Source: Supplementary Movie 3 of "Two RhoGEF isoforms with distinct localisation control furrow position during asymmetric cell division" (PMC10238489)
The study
The authors film living neuroblasts from dissected third-instar Drosophila larval brains. These cells normally divide into a large neuroblast and a smaller ganglion mother cell. The authors ask what two splice isoforms of Pebble (Pbl), the activator (GEF) of the GTPase Rho1, do during this division.

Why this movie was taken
It compares myosin in pbl3/pbl2 mutant neuroblasts carrying one of three pbl genomic constructs: Pbl-A+B (left, both isoforms), Pbl-A (middle, stop codon preventing functional Pbl-B) and Pbl-B (right, exons fused so that Pbl-A is not made). All cells express Sqh::GFP, which reports non-muscle myosin II; contrast appears inverted, so darker means more signal. Images are spinning-disk maximum projections, taken every 20 s. The clock (min:sec, from anaphase onset) runs from 1:00 to 7:40. Scale bars 5 µm.

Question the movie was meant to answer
Where is myosin over time during division, and how do cell and furrow shape change, when both isoforms or only one is expressed?

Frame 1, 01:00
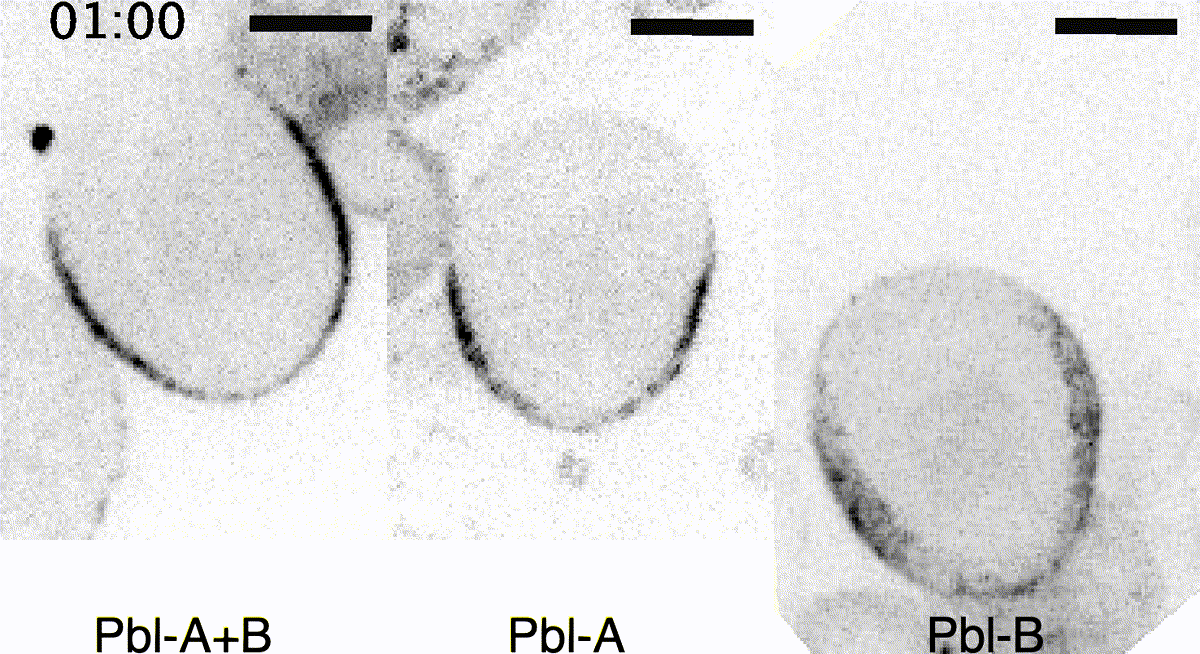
Each of these neuroblasts is about to divide unequally, using a cortex of actin and non-muscle myosin II that must be focused into one contractile ring. Pbl, the fly Ect2, loads Rho1 with GTP; Rho1 then drives actin assembly through formin and activates myosin through Rho kinase. In other work on neuroblasts, polarity cues clear myosin from the apical pole first, the basal pole follows under the influence of the spindle midzone, and the unequal timing helps shift the furrow basally so that the ganglion mother cell is small. The three rescues ask whether Pbl-A and Pbl-B share the job of positioning and driving that furrow.

One minute into anaphase, all three cells have already broken cortical symmetry. Sqh::GFP is weak over the upper pole, presumably apical, and concentrated along the flanks, continuing more faintly around the opposite pole. No cell has furrowed, so myosin is polarised but not yet a ring. Early polarisation therefore occurs with either isoform alone. In the Pbl-B cell, myosin forms a wider, patchier zone than the thin cortical lines in the other two; this may be a looser cortex, or a tilted surface flattened by the projection.

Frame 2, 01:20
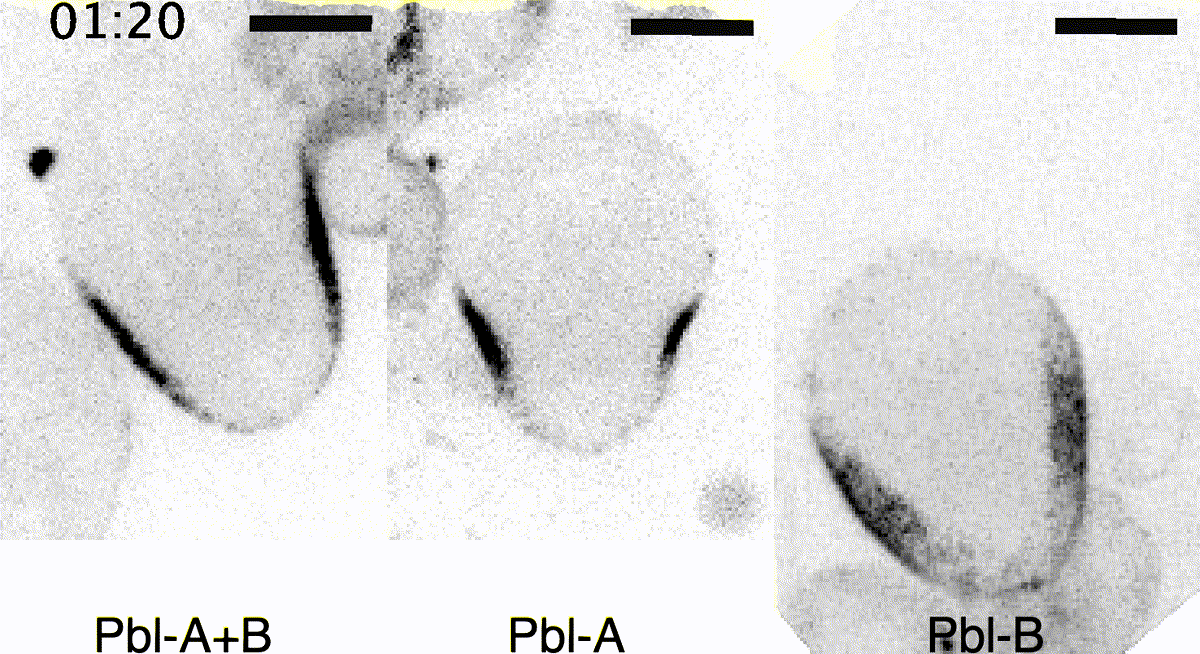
Within 20 seconds the cortex passes from polarisation to ring assembly, and the cells with Pbl-A begin to constrict. In the Pbl-A+B and Pbl-A cells, Sqh::GFP fades from the basal pole while the flank bands shorten, thicken and intensify. Myosin is probably flowing toward the furrow site as well as being recruited by local Rho1 activity, though total signal cannot separate the two. The flanks flatten under these bands and the basal pole pushes out by about a micron, as expected when a softened pole yields to pressure from a tightening girdle. The Pbl-A cell has the most compact band, placed basally, so Pbl-B is not needed for this focusing.

In the Pbl-B cell, myosin also strengthens on both flanks, but its zone stays broad and grainy, with some signal left near the basal pole. That pole has hardly moved, and the apical side bulges slightly instead. Focusing is either weaker or later with Pbl-B alone; a tilted division axis could exaggerate the width.

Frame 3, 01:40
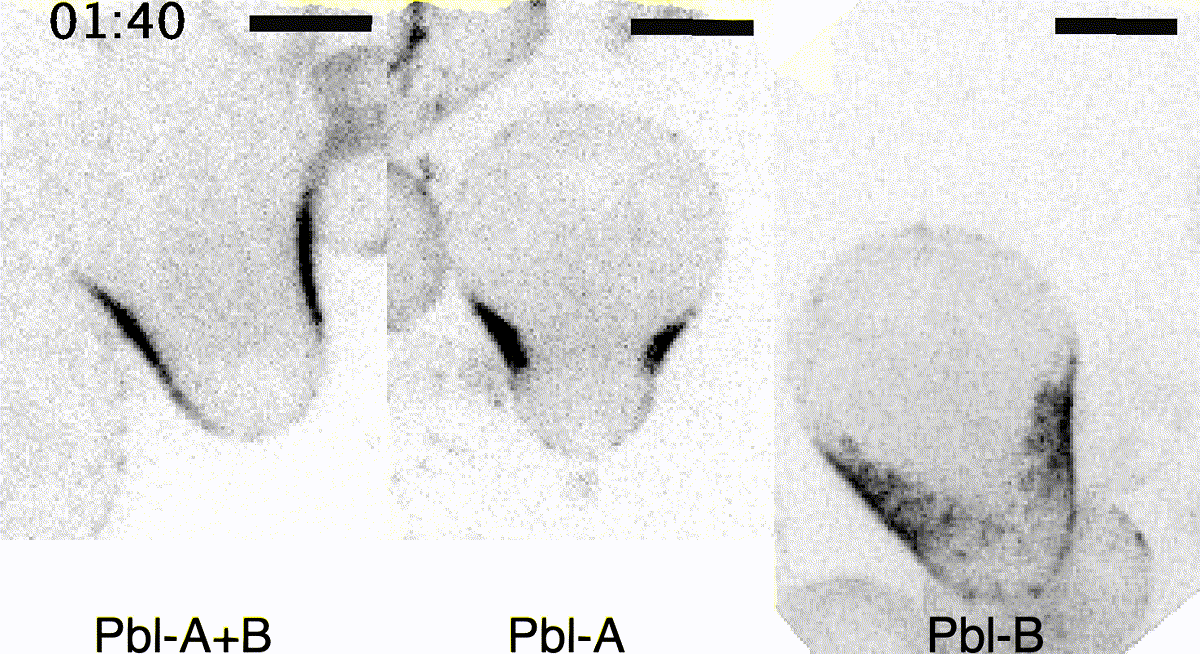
Contraction now bends the cortex in the two cells with Pbl-A, most strongly where Pbl-A acts alone. There the myosin bands thicken toward their basal ends and draw inward, narrowing the neck from roughly 7 to 5 µm and setting off a small basal bud from a rounder, slightly larger apical half. Cytoplasm is probably being squeezed into the myosin-poor apical side, where the cortex should be softer. In the Pbl-A+B cell, one flank bows slightly inward while the other stays straight, and its bands remain longer; Pbl-A alone is therefore enough for early ingression, though one cell cannot show that it is faster.

The Pbl-B cell is also generating force: its flanks straighten, its basal half narrows and its apical pole expands by about a micron. Its myosin remains diffuse, now extending across the cell between the flanks. That could be a poorly compacted ring, or the near face of a tilted ring collapsed by projection.

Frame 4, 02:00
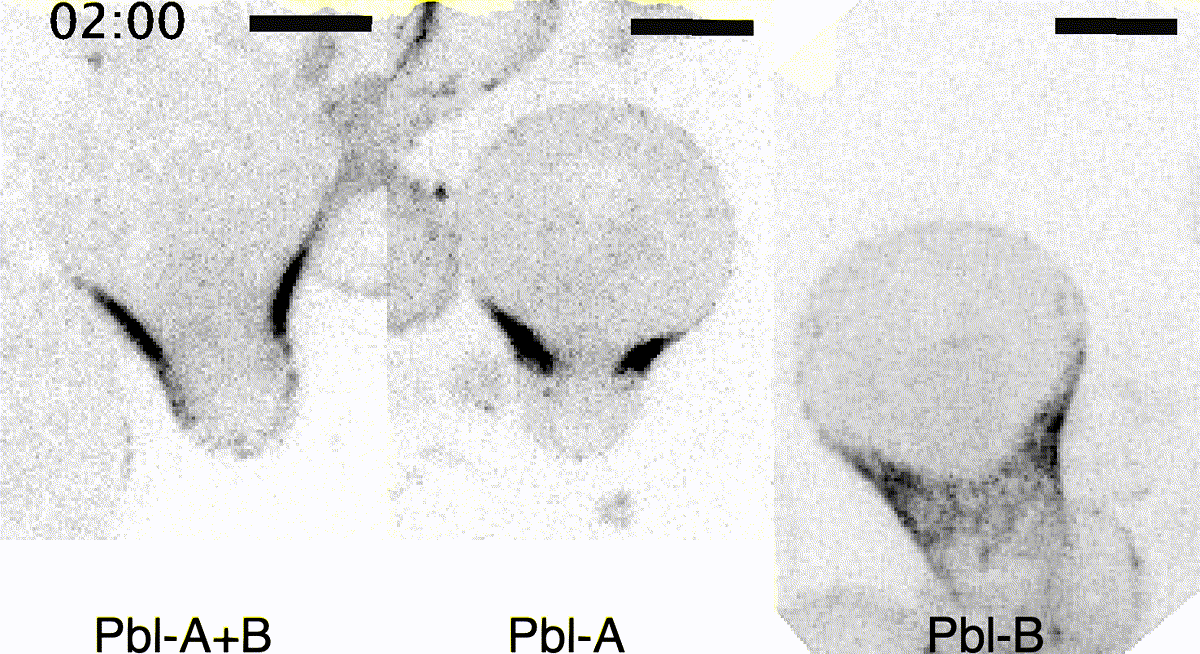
Constriction accelerates wherever Pbl-A is present, now resolving each of those cells into a large apical and a small basal domain. In the Pbl-A cell the compact myosin bands swing inward, narrowing the neck from about 5 to under 3 µm in 20 seconds, while the apical half stays rounded and the bud largely clear. The Pbl-A+B cell follows: both flanks now bend in and its neck shrinks to about 5 µm. Faint myosin speckles return along its bud cortex, probably because Rho1 activity or myosin flow extends basally from the ring; the Pbl-A cell shows little of this.

With Pbl-B alone, the apical half rounds up sharply above a funnel-shaped zone of myosin several micrometres long, and the waist narrows by only about a micron. The basal half looks drawn out rather than pinched into a bud, suggesting that contraction is spread along the neck. A tilted axis may still exaggerate the width, but the tapering flanks favour a truly broad contractile zone.

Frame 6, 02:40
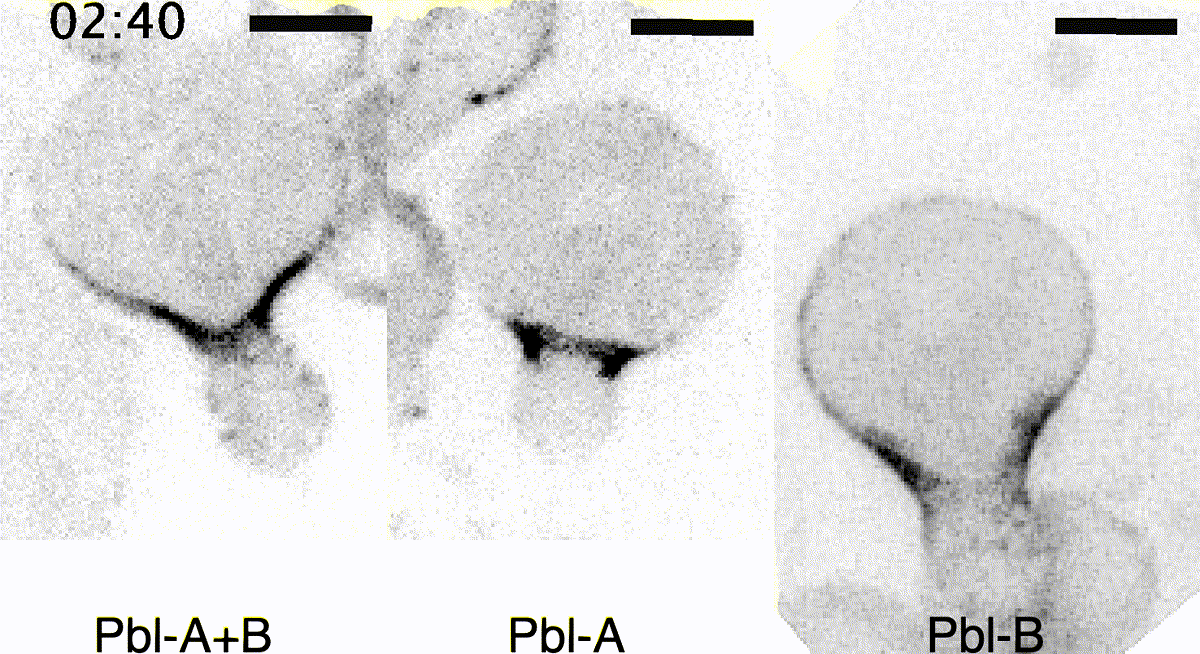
With both isoforms, the furrow now overtakes the Pbl-A ring, which pinched first but hardly narrows in this interval. In the Pbl-A+B cell, the neck shrinks from about 5 to just under 4 µm, the myosin bands converge beneath the neuroblast, and the bud rounds up and tilts. Myosin still trails several micrometres along the neuroblast side of the furrow, as if that cortex feeds the ring.

In the Pbl-A cell, two dense foci sit about 3.5 µm apart, now joined by a thin myosin line, while the neck outline stays between 4 and 5 µm. This is probably a compact ring turned nearly edge-on; its pause may reflect resistance from the midzone microtubules it encloses, though a tilting ring could hide some closure.

Pbl-B alone also improves its focusing: diffuse myosin fades between the flanks, clearer bands hug the neuroblast shoulders, and the waist narrows to just under 5 µm. The bands remain several micrometres long, and the basal half is still a speckled, parallel-sided column rather than a rounded bud, so constriction lags and the funnel persists.

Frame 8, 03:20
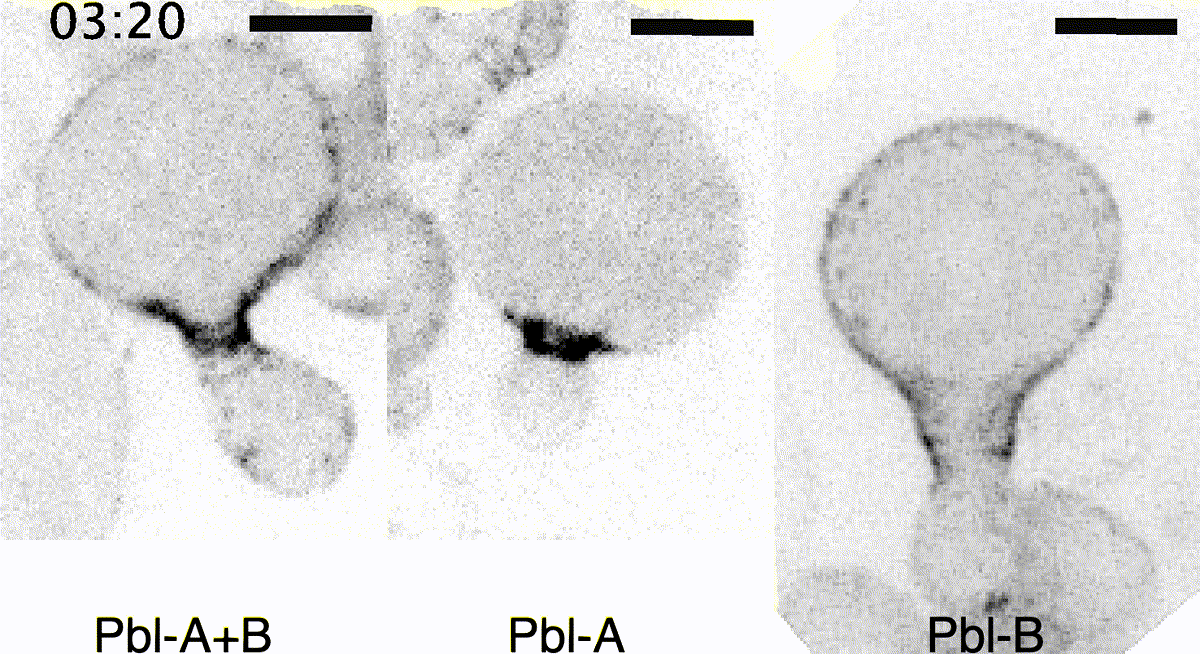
Myosin now spreads back from the furrow over the neuroblast cortex in both cells that have Pbl-B, while with Pbl-A alone it stays locked in the ring. Sqh::GFP speckles line the flanks and then the apical cortex of the Pbl-A+B and Pbl-B neuroblasts, and dot the Pbl-A+B bud. In other neuroblast work, myosin flows outward from the ring in a Pebble-dependent efflux (PMC5569077). Pbl-B probably promotes this, although fresh cortical recruitment would look similar: in a separate neuroblast of this study, GFP::Pbl-B itself lines the apical cortex from about 2:40.

In the Pbl-A cell, closure resumes and the two foci fuse into one dense mass about 3.5 to 4 µm across, above a small, pale bud. The Pbl-A+B ring also keeps closing, its cup-like neck narrowing from just under 4 to about 2.8 µm, while its bud grows from about 5 to 6 µm across, perhaps taking in cytoplasm before closure.

The Pbl-B cell narrows from nearly 5 to about 3 µm and begins to round a bud, but its neck lengthens and its myosin weakens along both walls. Its contraction is therefore still spread along a funnel.

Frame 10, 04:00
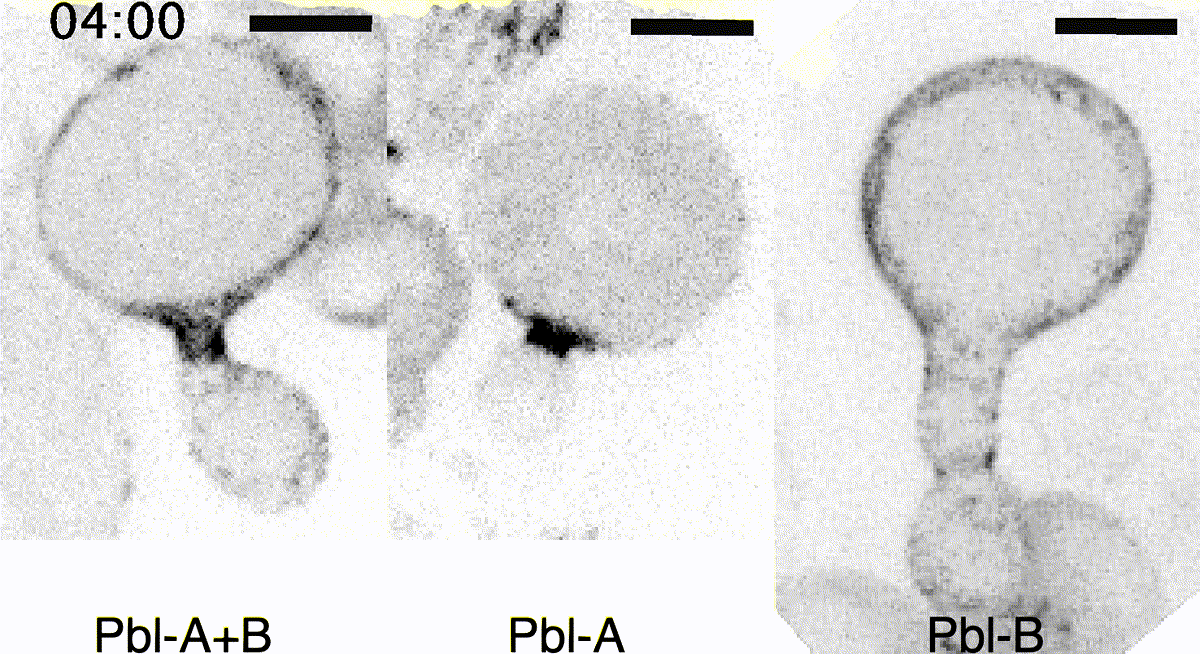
Myosin keeps building on the neuroblast cortex where Pbl-B is present, and with Pbl-B alone this now comes as the furrow loses it. In the Pbl-B cell, Sqh::GFP first strengthens along the flanks and apical pole while still lining the funnel; it then drains from the funnel walls as the neuroblast moves about 2 µm away from its bud. The funnel becomes a tube about 5 µm long and 3 µm wide, with small myosin foci only at its basal end, where the waist is narrowest. This suggests a weak ring at the bud neck, with cortical contraction probably stretching the bridge. The neuroblast's thick myosin rim may partly reflect cell movement or tilt in the projection.

With both isoforms, cortical myosin also rises over the neuroblast and bud, yet the furrow gathers into a dense collar about 2 µm wide. Pbl-A alone compacts its mass from about 3.5 to 2.7 µm while both daughter cortices stay nearly bare. Pbl-A thus probably holds myosin at the ring, and Pbl-B supports its cortical spread.

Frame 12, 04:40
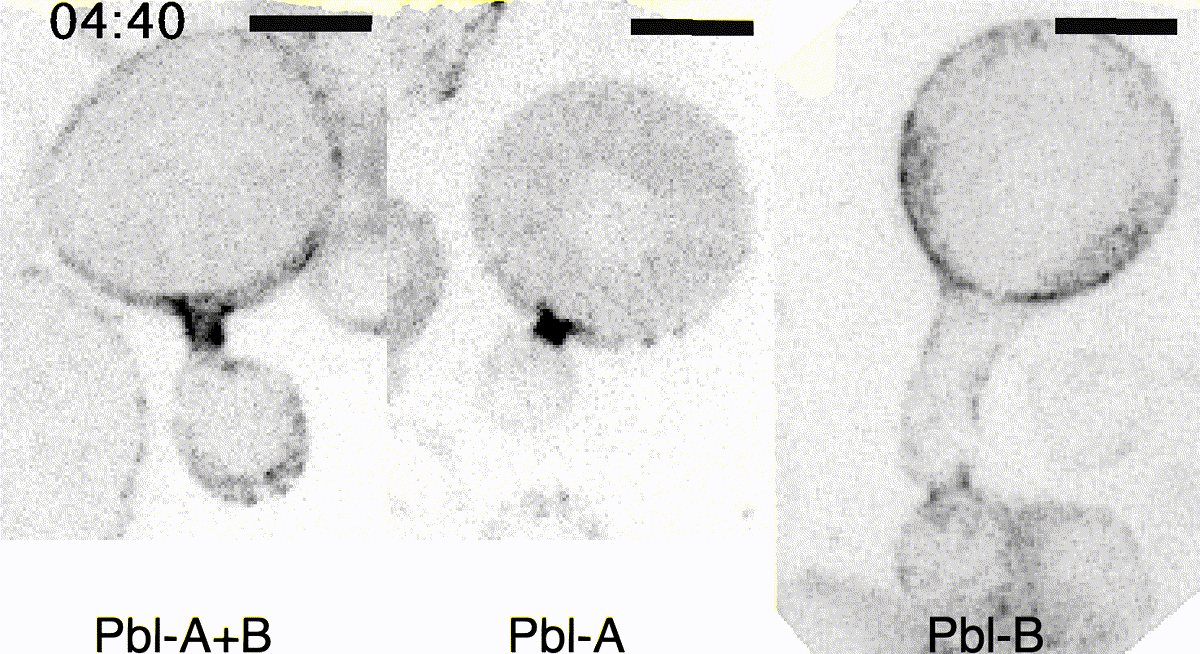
Cortical myosin now retreats from the apical neuroblast cortex toward the furrow side in both cells with Pbl-B, while all three rings tighten. In the Pbl-B cell, Sqh::GFP thins apically and persists in grainy patches on the flanks, then lines the neuroblast's base as it rounds up and pulls farther from the bud. The myosin-poor bridge stretches from about 5 to 8 µm, and its foci at the bud neck converge from about 2.1 to 1.4 µm apart. That weak ring can therefore still constrict. The myosin line across the neuroblast's base could be a second constriction, or cortex overlapping a tilted bridge in projection. In neuroblasts with trailing chromatids, late lateral myosin gathers into broad rings that can cut such pseudo-cleavage furrows (PMC5569077).

With both isoforms, apical myosin also declines, leaving a compact collar, a basal neuroblast band and speckles toward the bud's far pole. Pbl-A alone tightens its mass from about 2.7 to 1.8 µm. A pale central zone sharpens in that neuroblast, probably a re-forming nucleus excluding Sqh::GFP, so mitotic exit proceeds with little cortical myosin.

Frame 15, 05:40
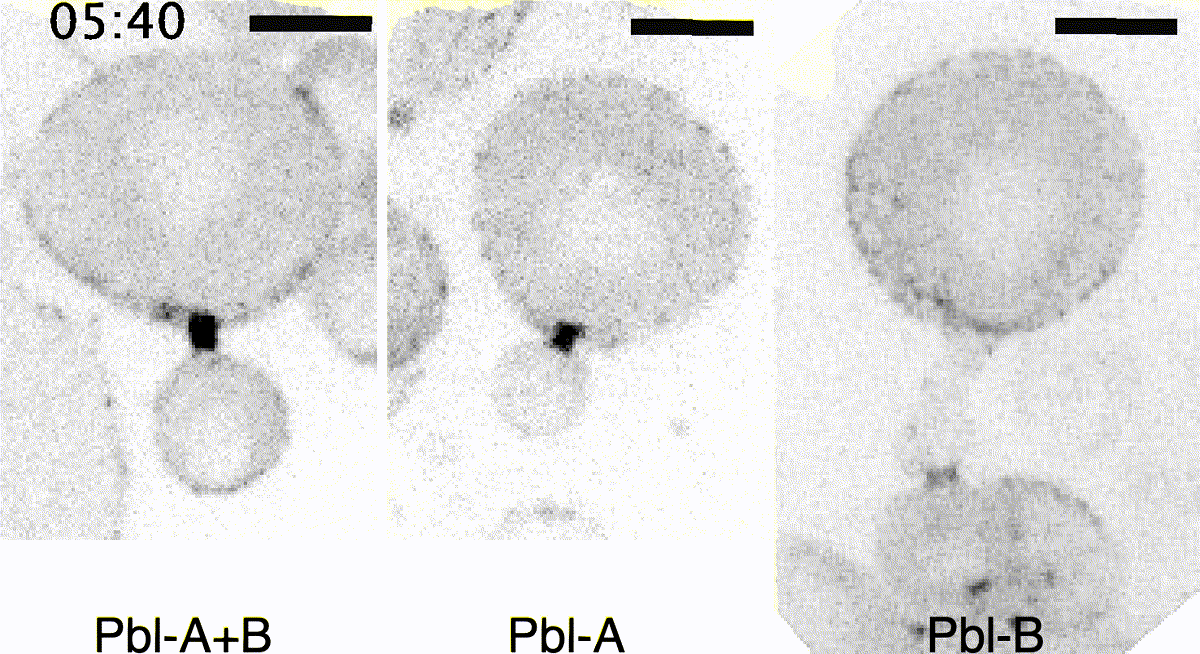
Cortical myosin now disassembles as all three cells exit mitosis, leaving the furrow as its main site where Pbl-A is present. In the Pbl-B neuroblast, Sqh::GFP first gathers into a basal crescent, then fades within about 40 seconds. The cell broadens slightly and settles about 1.5 µm back toward its bud, which supports cortical contraction having stretched the bridge. The bridge becomes so faint that its upper part is lost by 5:00; when it shows again at 5:40, it tapers to a narrow stem just beneath the crescent. This favours a second constriction at the neuroblast's base, though a bridge tilted out of the imaged depth would also look thin. The ring at the bud neck keeps closing, its two foci drawing together from about 1.4 to 0.85 µm at nearly constant brightness.

With both isoforms, the flared collar condenses from about 1.9 to 1.4 µm as myosin leaves the neuroblast's base, and the bud's polar speckles even out into a thin rim. The Pbl-A mass shrinks too, from about 2 to 1.5 µm across. Pale centres, probably nuclei, appear by 5:00 in the Pbl-A+B and Pbl-B neuroblasts, so incomplete constriction does not block mitotic exit.

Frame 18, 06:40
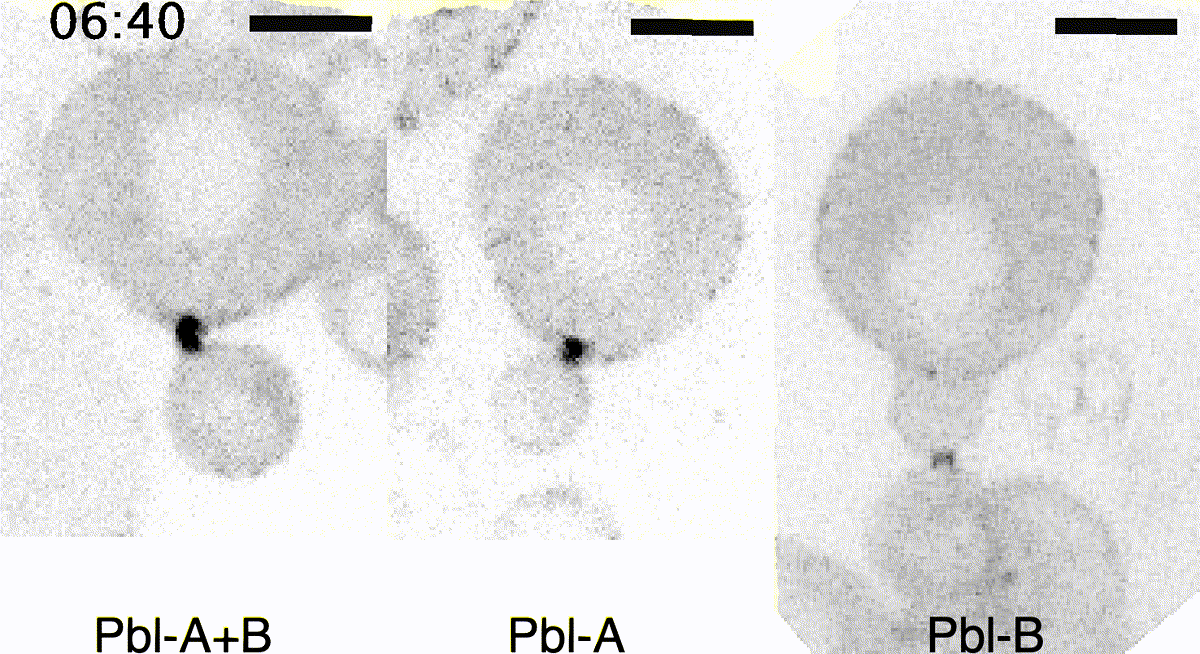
As the Pbl-B neuroblast loses its late cortical myosin, it relaxes and takes back the stretched bridge. At 6:00 the bridge is a rounded lobe on the bud neck, pinched off from the neuroblast in projection beneath the dimming basal crescent. By 6:20 the crescent is nearly gone, and over those 20 seconds the pinch opens abruptly, leaving a stubby lobe about 3.5 µm wide and 3 µm long, filled with cytoplasm continuous with the neuroblast. Cytoplasm probably flows in as cortical tension drops, though some apparent widening could come from tilt. This reopening suggests that the crescent marked a reversible second constriction. The ring at the bud neck does not reopen: its foci draw together from about 0.85 to 0.55 µm, so the lobe stays on the neuroblast side.

With both isoforms, myosin persists as a dense plug little more than 1 µm wide beneath a nearly bare neuroblast cortex, and the bud loses its rim. The Pbl-A mass has condensed to about 1.2 µm by 6:00, the last new view of that cell, since its image then repeats. Nuclear zones remain clear in the Pbl-A+B and Pbl-B neuroblasts, consistent with mitotic exit.

